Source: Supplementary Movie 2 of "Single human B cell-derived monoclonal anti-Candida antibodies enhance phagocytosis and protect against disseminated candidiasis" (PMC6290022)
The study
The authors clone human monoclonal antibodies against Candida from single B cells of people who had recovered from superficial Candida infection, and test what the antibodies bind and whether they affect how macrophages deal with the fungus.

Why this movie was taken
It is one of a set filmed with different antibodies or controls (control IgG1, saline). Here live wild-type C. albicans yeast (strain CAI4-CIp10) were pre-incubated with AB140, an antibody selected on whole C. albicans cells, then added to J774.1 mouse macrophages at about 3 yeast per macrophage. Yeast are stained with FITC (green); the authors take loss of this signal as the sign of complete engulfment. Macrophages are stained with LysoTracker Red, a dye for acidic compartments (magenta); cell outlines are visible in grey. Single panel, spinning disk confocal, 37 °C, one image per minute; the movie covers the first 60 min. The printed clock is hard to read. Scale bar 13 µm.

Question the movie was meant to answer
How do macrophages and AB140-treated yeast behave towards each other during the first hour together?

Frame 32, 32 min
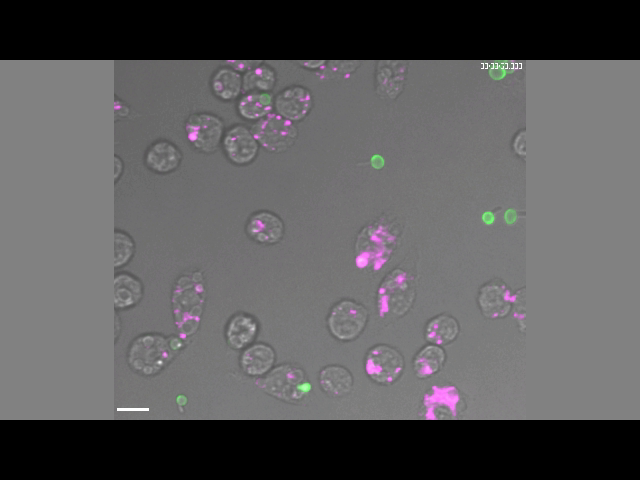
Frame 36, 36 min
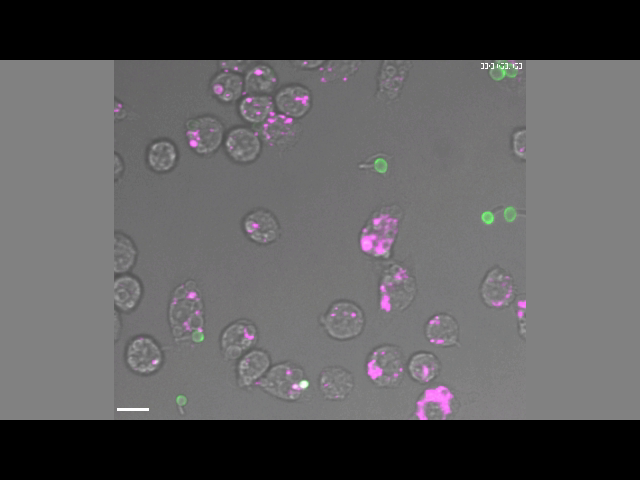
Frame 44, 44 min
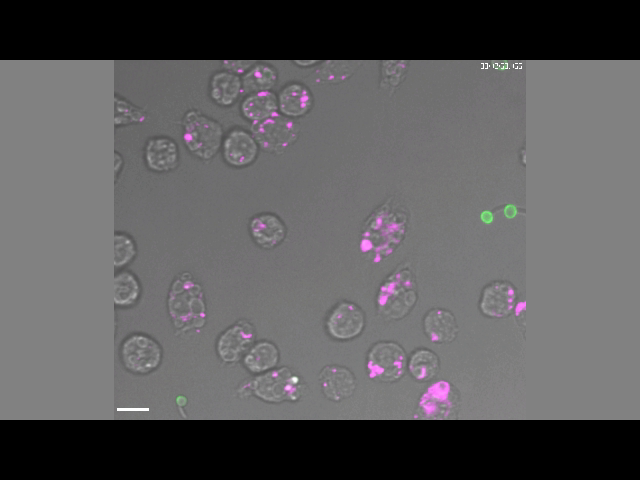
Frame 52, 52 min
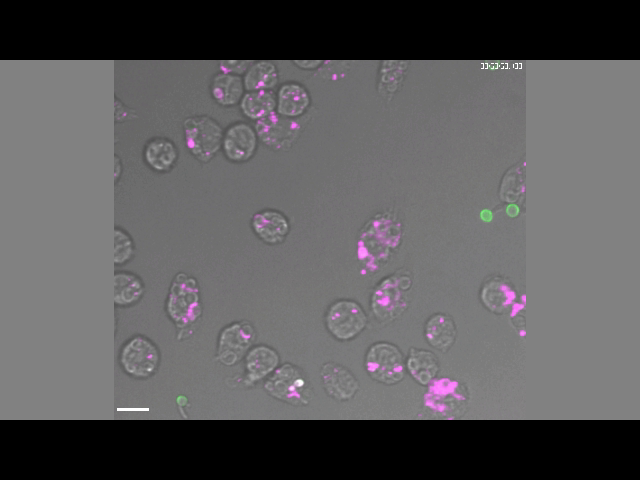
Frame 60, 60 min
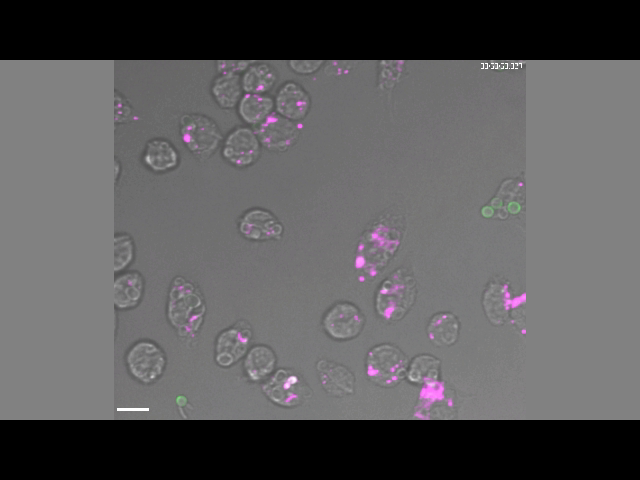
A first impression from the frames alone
A macrophage that has fed loses nearly all its LysoTracker within about 2-3 min as its round bodies become clear. Seen: this cell darkens a yeast at about 16-18 min and carries a LysoTracker patch or bar beside its round bodies for about 30 min. The bar is strong at 46 min, shrinks by 48-49 min and is almost gone by 51-54 min, when two or three sharply outlined round bodies stand out. The cell also alternates between compact, high-contrast and spread shapes (compact near 38-39, 48-49 and 58 min). Neighbours keep their LysoTracker, so bleaching cannot explain the loss. Known: C. albicans can neutralise or rupture phagosomes, and LysoTracker needs intact acidic compartments. Inference: this could be phagosome or lysosome leakage, neutralisation by the yeast, or early macrophage damage. Focus is the main alternative, because the cell changes height when it rounds.

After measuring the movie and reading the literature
Fed macrophage's acid-dye signal fades from view
One macrophage that had eaten several yeast slowly lost most of its acid-dye signal over about 25 minutes and the last of it within about 3 minutes, but the single-plane movie cannot tell whether the acid compartments failed or moved out of view.

What this movie lacks comes first: there is no z-stack, pH dye, rupture reporter or death stain, so the cause of the loss is untested. The finding rests on 1 of 15 eligible cells in Movie 2.

A small macrophage in the lower group takes up yeast at about frames 2-6 and again at 14-18, when their green coat disappears. For the next half hour it holds a patch, then a bar, of LysoTracker beside its round bodies. By frame 50 the bar is almost gone, and at 55-59 the cell is at background.

The observation is real, but its timing needs correcting. The signal is highest around frames 18-25 and had lost about three quarters of its frame-25 value by frame 48. The striking step, 3,604 to 384 between frames 48 and 50, ends that decline. Without a threshold the cell still reaches background. The field dims by about 31%, so bleaching may add to the slow phase but not to the last step. The round bodies are visible from frame 18, long before the loss.

Leakage, neutralisation and use of lysosomes would all look like this, and so would a small compartment leaving the confocal plane. One neighbour, with no yeast seen in it at the time, also goes dark at frame 14 and regains its dye from frame 17. A Movie 1 cell dims, brightens and dims again by eye. Disappearance in one plane is therefore not proof of lost acidity. I favour redistribution at about 50%, because the bar breaks into fragments as the cell spreads.

Three measurements go against that reading. The neighbour is dark when compact and recovers on flattening, the reverse of the target. The target stays dark for ten frames in both shapes. And its decline is long. Real loss of acidity therefore keeps about 38%. Death is unlikely: the outline stays sharp to the end.

Four other movies gave no clear repeat: eight flags, mostly tracking errors or cells that kept dye, with one unresolved cell in the IgG1 control movie; saline gave no flag. Nothing here links the loss to AB140.

The source paper's Fig. 8 and text report uptake and migration, not dye loss. Nearest known is PMC6134096, where C. albicans phagosomes lose acidity, but with growing hyphae and after hours. Weak dye around live yeast is known with this strain, dye and cell line (PMC4324242). A z-stack, or the remaining two hours of the recording, could decide.

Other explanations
1) Real loss of acidity, by lysosome use on several phagosomes, neutralisation or leakage (about 38%). For: at least two, probably three yeast eaten; decline over about 25 min, then absence in every later shape. Against: no dye-lined rim is seen to fail and no diffuse flash; recoverable loss in 1 neighbour; published rupture is tied to growing hyphae at hours (PMC6134096), while these bodies stay round. Untested: pH and membrane integrity.
2) Early macrophage death (about 4%). For: small protrusions and shape changes. Against: sharp outline and movement to frame 60. No death dye.
3) Bleaching or dye depletion alone (about 3%). For: the field falls about 31%. Against: about 90% lost in 2-3 min in one cell.
4) Display clipping or compression hiding a dim remnant (about 5%). For: 8-bit overlay with blocky colour. Against: the unthresholded signal reaches background, though signal clipped before export cannot be recovered.

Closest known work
Nearest: PMC6134096 (opened): in RAW cells, phagosomes around growing C. albicans hyphae show transient pH flashes, then lasting alkalinisation and dye leakage, without macrophage lysis. Same: sudden loss of acidity in a living fed cell. Differs: hyphae, about 3 h, ratiometric pH and an SRB leakage dye; yeast-locked cells did not do it. Left as new, only if the loss is real: first hour, no visible hypha, whole-cell dye, antibody-coated yeast, 1 cell.
PMC4324242 (opened): LysoTracker Red with strain CAI4+CIp10, partly in J774.1 cells; live yeast delay dye around phagosomes and 6-22% of phagosomes are positive. Same: dye, strain, cell line. Differs: it scores acquisition per phagosome, not loss of whole-cell dye.
PMC3953444, PMC4006850 and PMC11482207 (not opened, abstracts only): neutralisation by C. albicans, non-acidified C. glabrata phagosomes, and lower dye in swollen hyphae.

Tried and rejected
The first detector missed the target because bright touching neighbours merged into it; its negative result was discarded. It also listed brief gaps in several movies; only the neighbour at (435,332) was checked by eye, so the rest are not used. The second detector recovered the target (6,054 to 384) as the only hit among 15 eligible cells in Movie 2. Of 8 flags elsewhere: dye plainly stayed in Movie 1 at (476,188) and (252,392) and in Movie 3 at (402,281); Movie 1 (458,200) kept dye to frame 53 and then flickered; Movie 4 (436,401) kept dye and is cut by the crop edge; Movie 4 (151,370) is unresolved; Movie 1 (353,369) dimmed but was not gone at frame 16, and Movie 3 (364,394) kept dye, both in selected frames only. The numeric trace of the Movie 1 control cell in a check read zero while dye was visible, so it was discarded. Sharpness rose at compact frames but did not follow the signal in a simple way. The claim that round bodies become clear only at the loss was rejected.

